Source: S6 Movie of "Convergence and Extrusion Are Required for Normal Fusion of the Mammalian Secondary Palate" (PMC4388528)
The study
The secondary palate, the roof of the mouth, forms from two palatal shelves, each covered by epithelium over mesenchyme. The authors film shelves in explant culture and use drugs and mouse mutants to ask how the epithelial cells behave and whether actomyosin contractility matters.

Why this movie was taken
It is the untreated case for the actin imaging. The anterior palate of an E14.5 Lifeact-mRFPruby mouse, dissected with recently adhered shelves, lies oral side down in a glass-bottom dish at 37°C. All cells express Lifeact-mRFPruby, which binds filamentous actin; brighter grey means more signal. A single spinning-disk confocal plane is shown, Z1 (0 µm, oral surface), every 10 min for 7 h 40 min, clock bottom right. Scale bar 20 µm. Overlaid marks may appear in some frames: red arrowheads for the leading edges of the shelves, green arrowheads for the lateral edges of the epithelial seam; yellow and red arrows mark cells or events the authors point out.

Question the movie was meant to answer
How is filamentous actin distributed at the oral surface over time, and what do the shelf edges and the epithelial cells do?

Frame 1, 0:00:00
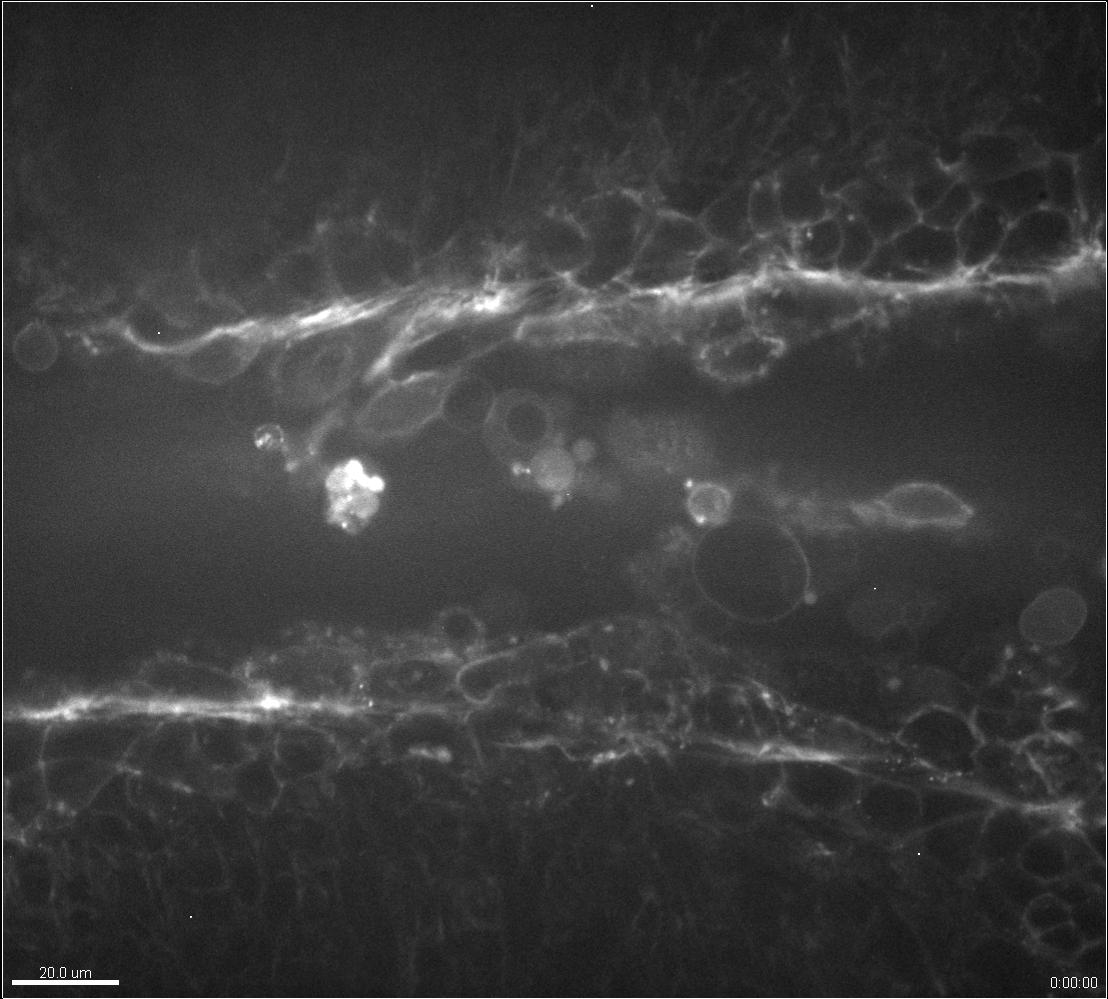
The secondary palate forms when two shelves, each a mesenchymal core wrapped in epithelium, meet at the midline. Their epithelia join into a seam that must then be removed so the mesenchyme becomes continuous. Because Lifeact-mRFPruby binds F-actin in every cell, it shows cell cortices and any larger actin assemblies. These assemblies could generate tension if myosin II works on them, but this movie does not label myosin. The untreated explant asks whether actin organises at the oral surface as the shelf edges and epithelial cells move.

At this plane the two shelves are still apart, separated by a gap of roughly 70–95 µm, so any adhesion already made probably lies deeper. Each shelf edge carries a thick F-actin bundle spanning many cell widths, nearly continuous on one shelf and more broken on the other. Behind it, epithelial cells show thin cortical actin outlining a packed sheet. Such cables draw tissue edges together in other epithelia, but one frame cannot show contraction here.

On the gap side of the cables, flattened or elongated cells cling to the edges, perhaps periderm. Rounded cells lie between the shelves, and one intensely labelled, lobed cell looks like a blebbing cell, possibly dying or extruded; its fate is not yet shown.

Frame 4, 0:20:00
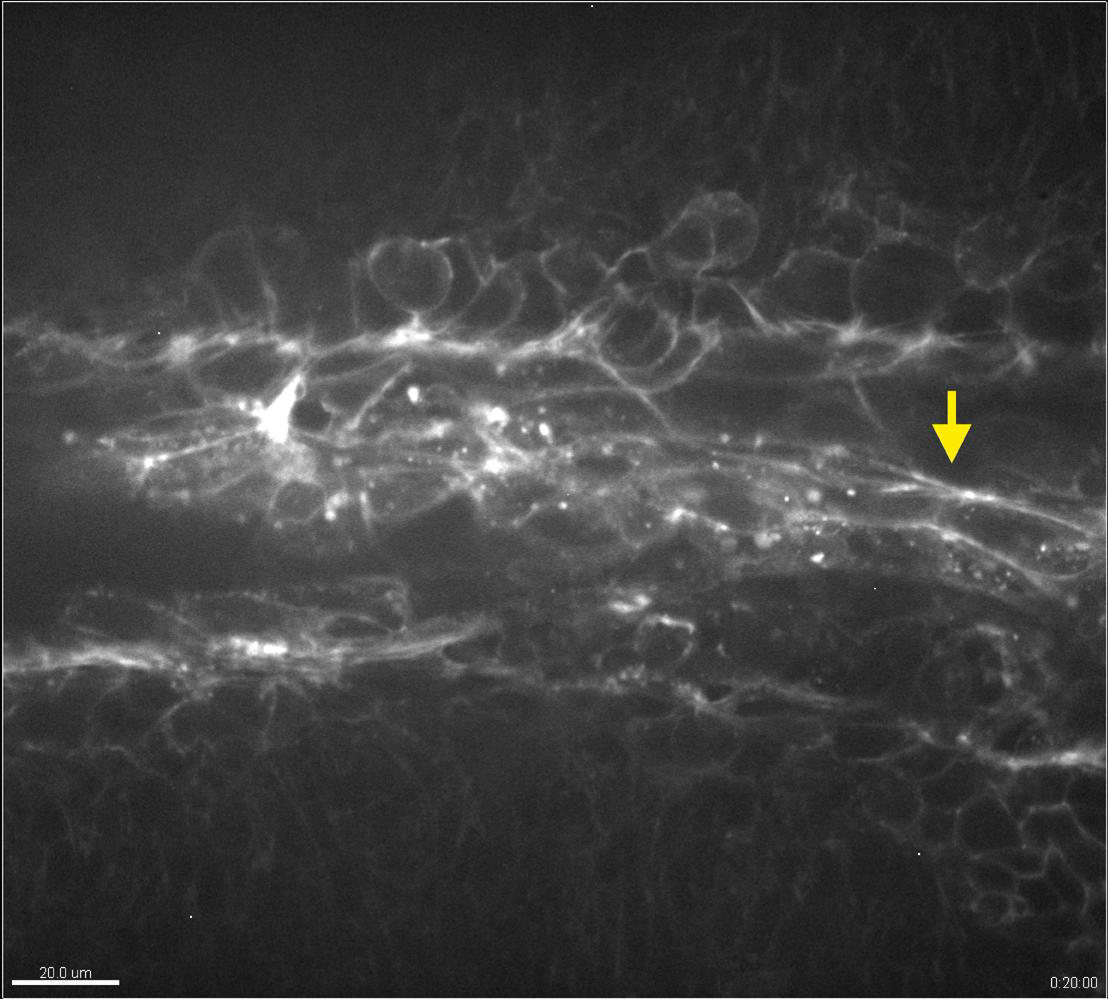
The shelf edges seem to draw together at this plane, but mostly the whole explant is shifting toward its oral side, so the fixed plane meets deeper, narrower levels of the cleft. The distance between the actin cables falls by roughly 10–25 µm in 20 min, most where the gap was widest, and a sheet of cells now occupies much of it. A companion movie 5 µm deeper in this explant already shows the same edges, sheet and mesenchyme at 0:00; followed as one tissue level, the edges close by only about 1 µm. So the marked spindle-shaped cell, almost alone at first, joins a chain at 10 min and a band with long F-actin bundles at 20 min mainly because a seam formed deeper enters the plane. Settling, swelling or focus drift could move the explant.

One shelf's cable becomes more uneven, with F-actin foci where cell borders meet it. An oblique bundle from that edge reaches the lobed cell, which gives way to small bodies, and a dense actin wedge with fanning strands comes into view. Such convergence suggests local contraction, perhaps around a dying or extruding cell, but the wedge already lay deeper at 0:00, so its formation is not seen.

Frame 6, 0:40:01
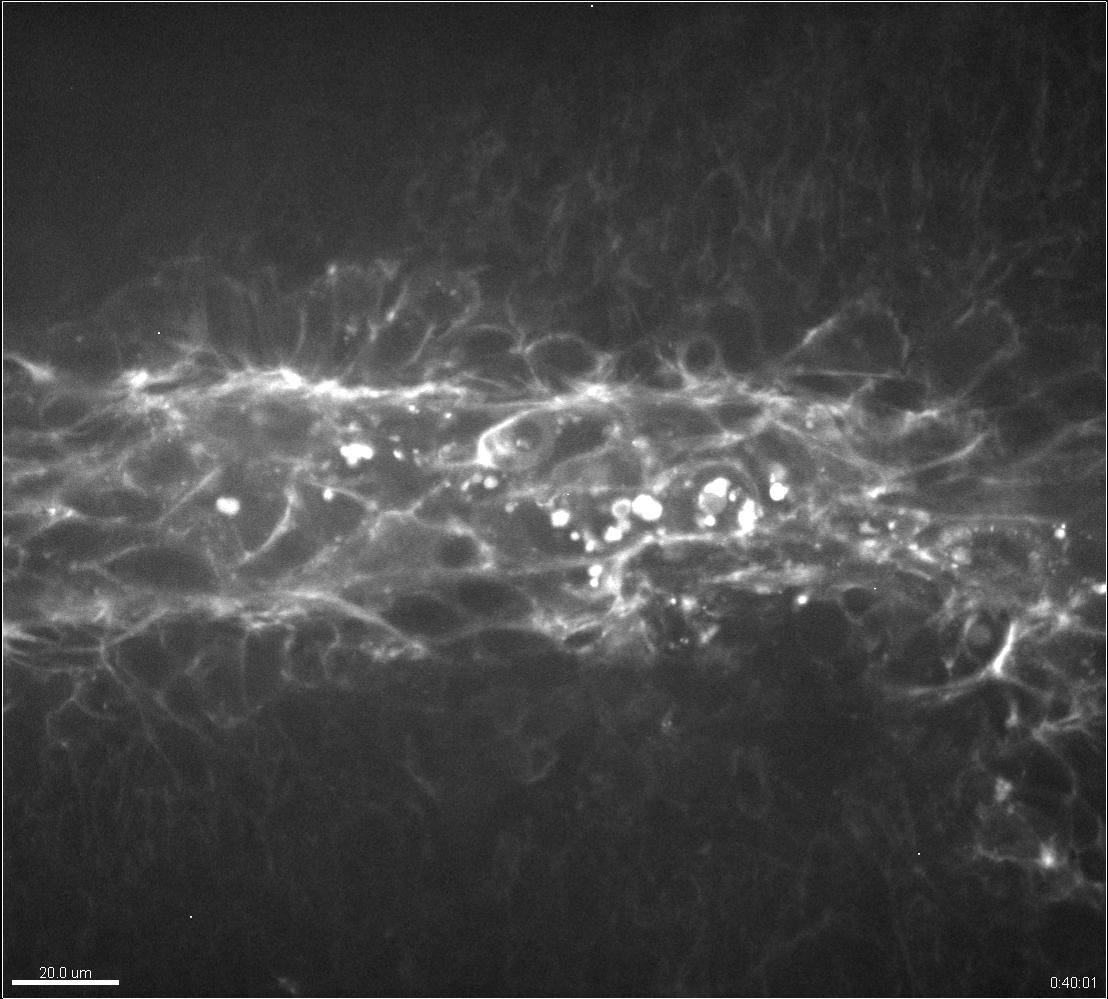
The explant keeps moving through the plane, which now cuts a level where epithelial cells already fill nearly all of the space between the shelves. The actin cables are about 60 µm apart on the better-defined side at 20 min, roughly 53 µm at 30 min and 41 µm at 40 min. Yet the same edges, followed from 5 µm deeper at 20 min to this plane at 40 min, keep their spacing to within about 1 µm, so real closure over this interval is slow. The polygonal, actin-outlined cells that bridge the uncovered strip by 30 min were likewise in place deeper beforehand.

The more continuous cable persists at each level, so it probably forms a tall belt along the shelf edge. Behind it, closely spaced, narrowed cell borders converge on F-actin foci, as expected if the cable gathers the edge by contraction, though deeper tissue could also pull it in.

The dense wedge and the marked midline bundles are gone from the plane by 30 min; with depth changing, this says little about how fast they remodel. Large, intensely labelled bodies come into view among the midline cells, some inside rounded outlines, suggesting fragmenting or engulfed dying cells within the seam; Lifeact alone cannot prove apoptosis.

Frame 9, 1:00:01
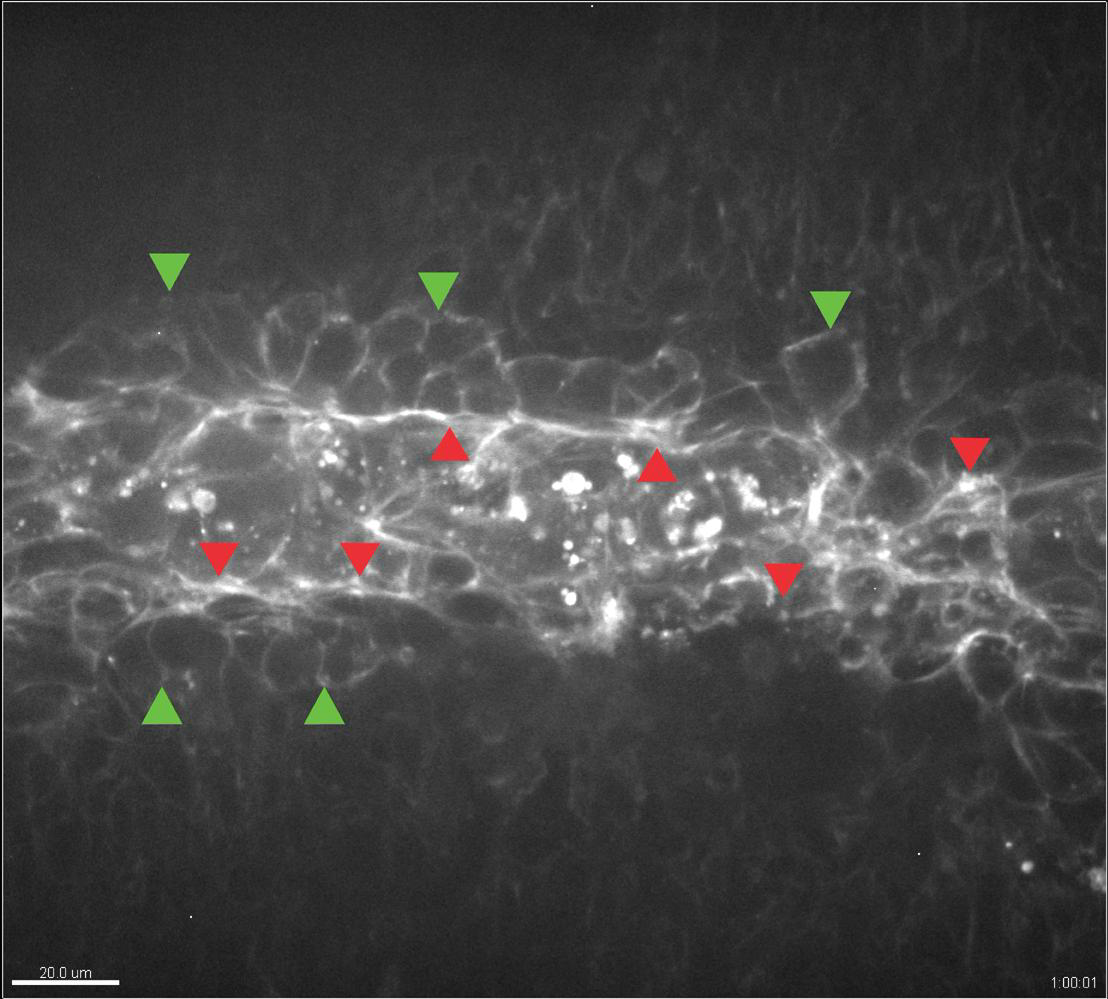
The F-actin cables of the two shelves lie closer together at each deeper level that enters the plane as the explant goes on shifting orally. They are about 41 µm apart at 40 min, 38 µm at 50 min and 32 µm at 60 min on the better-defined side. The edges followed from 5 µm deeper at 40 min to this plane at 60 min do not approach measurably, so these distances mainly trace the narrowing cleft. The authors' marks confirm the cables as leading edges. They also place the seam's lateral borders only one to three cells behind, so the epithelium there is a narrow band.

The more continuous cable looks sharper and straighter here, consistent with a line under tension. Behind it, the fanned, narrowed cells give way to rounder outlines, probably because different cells enter the plane.

Farther along, this edge bends inward by 50 min, and a short, dense F-actin bar stands there by 60 min, probably a local contractile assembly. A midline focus with radiating strands also comes into view, a further sign of local contraction. One large rounded profile still holds its bright bodies, now more granular, consistent with breakdown of engulfed debris.

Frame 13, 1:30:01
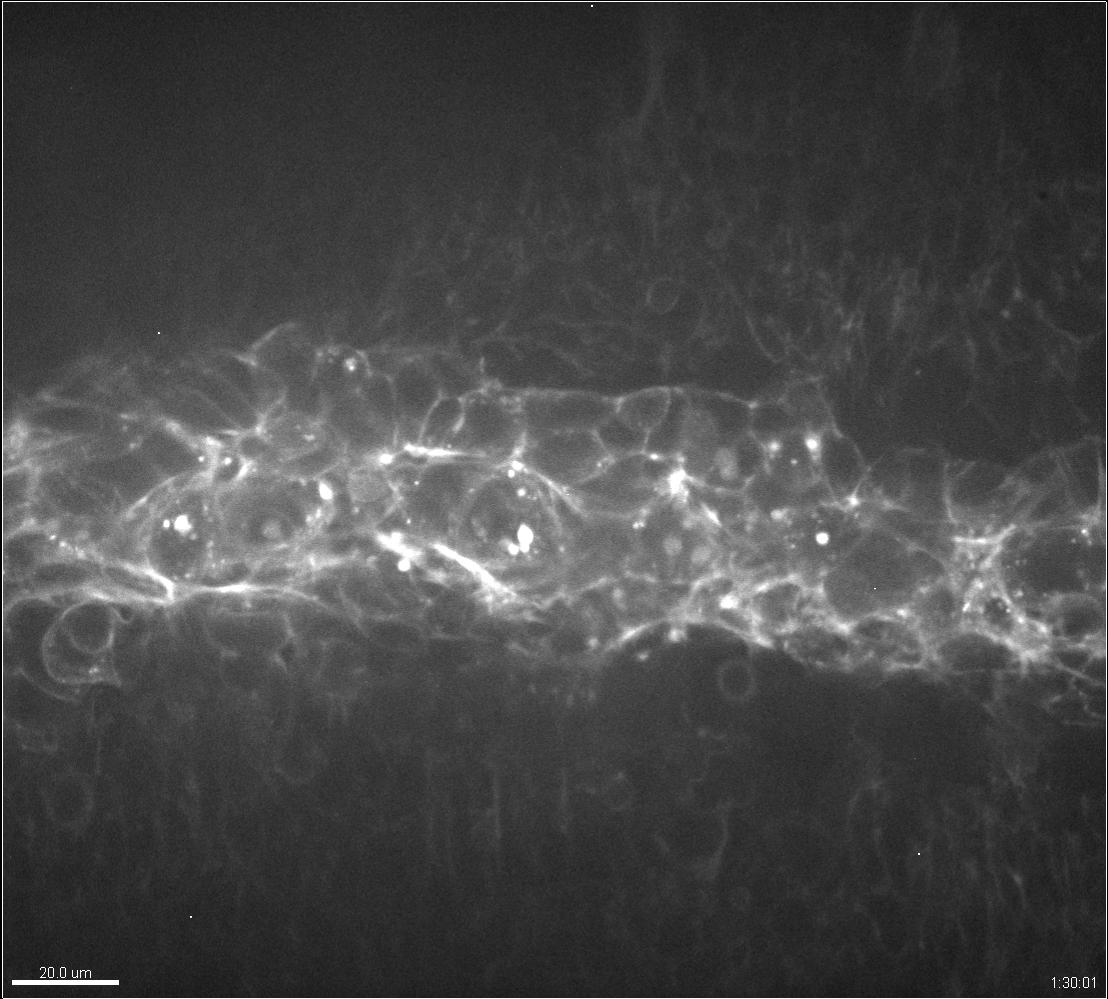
The plane is passing below the better-defined shelf edge's F-actin cable, so the view changes from a cabled edge to a more continuous sheet of marginal and midline epithelial cells. The cable is still long and nearly straight at 1:10, then shortens to fragments by 1:20–1:30. The polygonal cells that then occupy the lost stretch lay 5 µm deeper about half an hour earlier, where the cable was already patchy by about 0:50–1:00. Loss of the cable here therefore mostly reflects depth, although some disassembly is possible. A dense F-actin focus with radiating strands persists where the cable's end lay, perhaps a local contraction.

The remaining cable segment and the lateral border behind it have both moved 5–7 µm since 1:00, but the opposing shelf's tissue shifts about as far in the same direction, so most of this is drift. The same tissue level shows no measurable closure. By about 1:10 the plane lies roughly 20 µm deeper in the tissue than at the start, and cuts the seam's interior rather than its oral surface.

The dense bar seen at 1:00 has gone by 1:10. Fewer bright bodies remain; one persists inside a large rounded profile, consistent with engulfed debris, though others may have been cleared, shed or moved out of plane.

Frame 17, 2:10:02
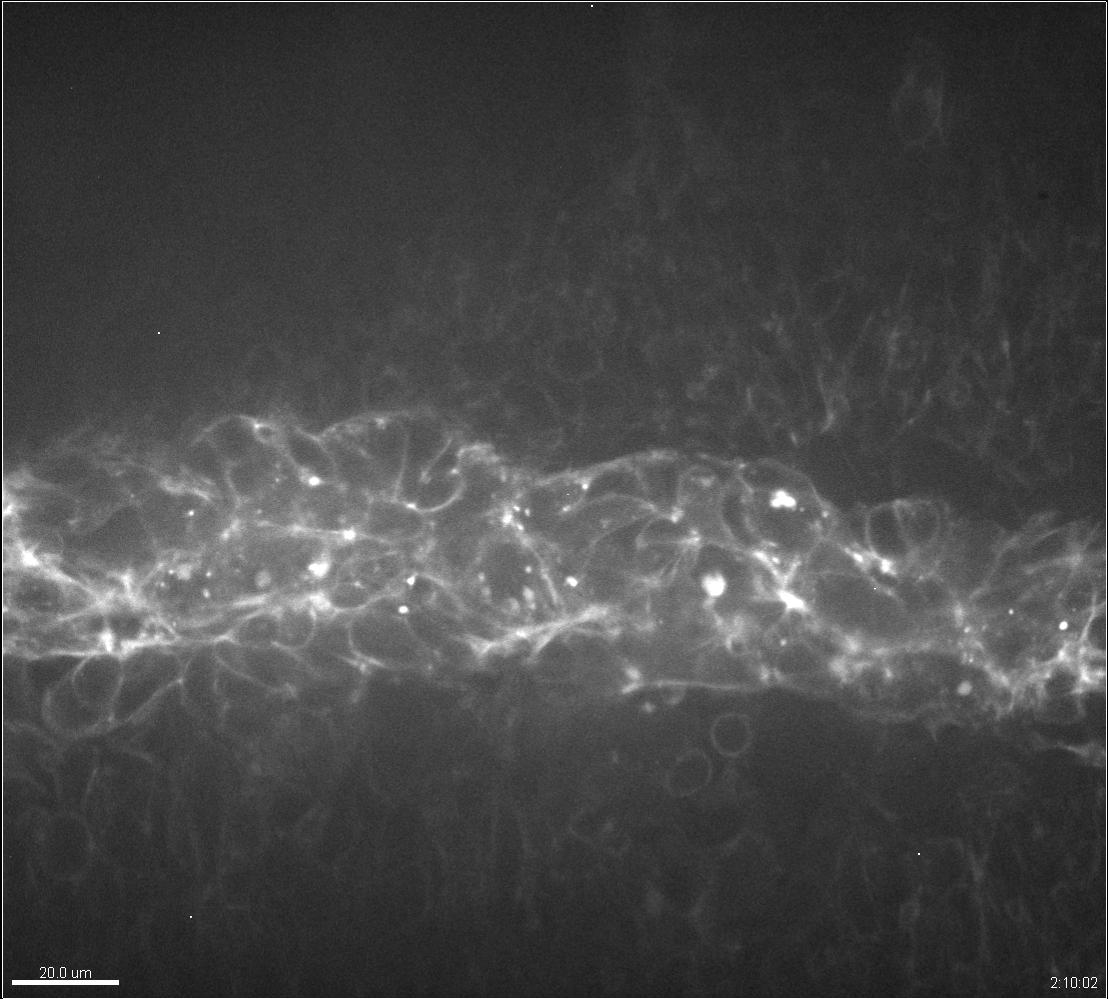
The epithelial band keeps remodelling while its width changes little. Landmarks on both shelves shift about 10 µm the same way, so only relative distances count, and some of the earlier one-sided advance may also be drift. Across the central stretch the lateral borders stay about 43–45 µm apart. Toward one end, the outer border closes on the opposing cable by roughly 8 µm.

Marginal cells reorganise around short-lived F-actin assemblies. One focus condenses into a star by 1:40, gathers narrowed cells in a fan at 1:50 and disperses by 2:00. By 2:10 other wedge-shaped cells fan from new foci, resembling rosettes. Pulsed contraction probably drives this, permitting intercalation or extrusion, but neither is resolved here. The thick oblique midline bundle also disperses, supporting a transient assembly.

Behind the opposing cable, rounded epithelial outlines become distinct, either moving toward the seam or entering the plane. The bodies inside the large rounded profile dim and break up, while another large bright body appears by 2:00, suggesting continuing cell death.

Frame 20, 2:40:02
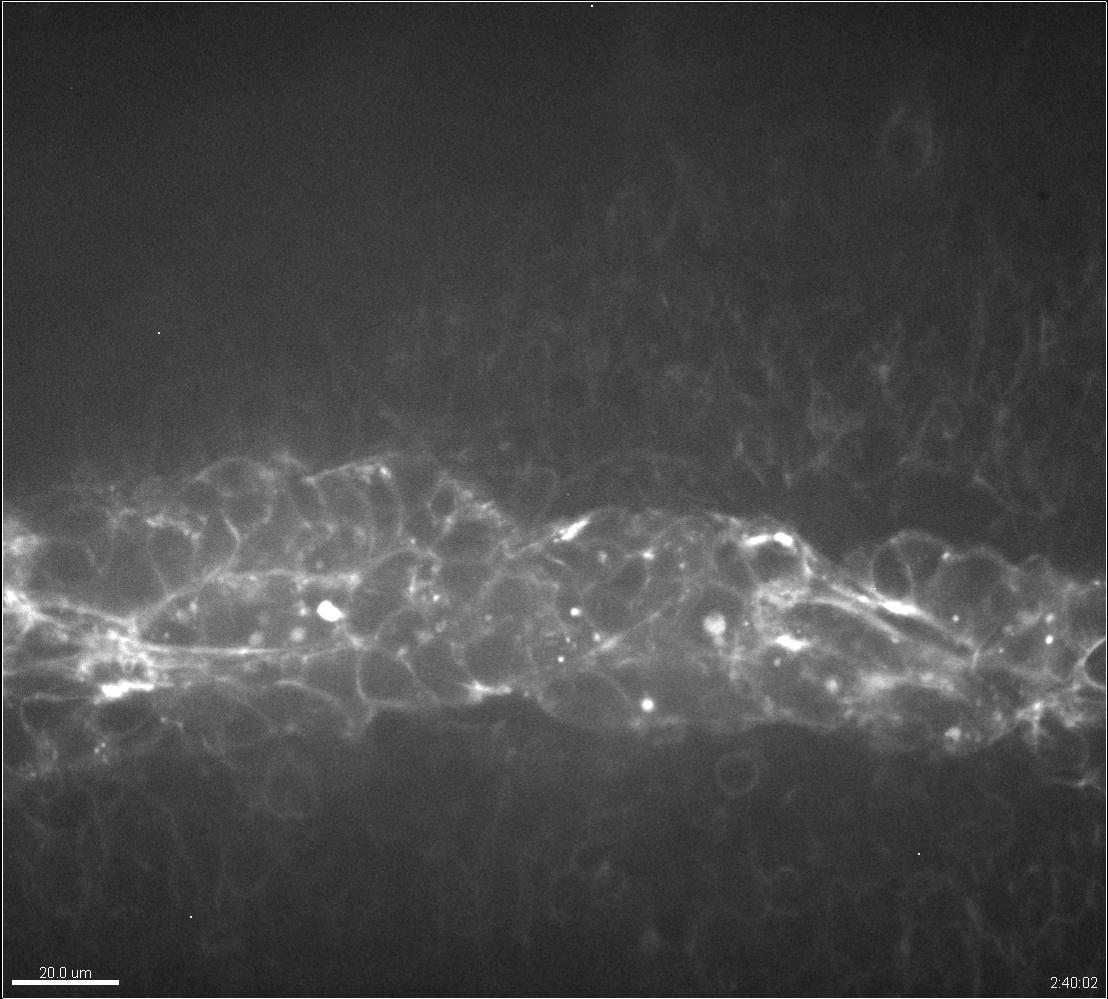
The epithelial band remains nearly as wide while its F-actin shifts from scattered fans to a few long bundles and dense foci. Both shelves drift about 7 µm together; allowing for that, one border closes by only about 3 µm centrally, so convergence is now slow.

The fans seen at 2:10 have largely opened by 2:30, leaving rounder, polygonal cells, as expected if each contraction is brief. The central stretch of straight marginal cable also fades, and broad cell outlines occupy that edge. By contrast, toward one end of the seam, a midline focus compacts by 2:20 and persists to 2:40, with long, straight bundles running from it along the seam beside a debris-containing, lens-shaped profile. These bundles probably carry tension along the seam; cells stretched between neighbours could look similar. Farther along, the midline star disperses as parallel bundles lengthen near the border.

One bright body becomes compact and intense while another dims inside its rounded profile, consistent with debris forming and being broken down asynchronously.

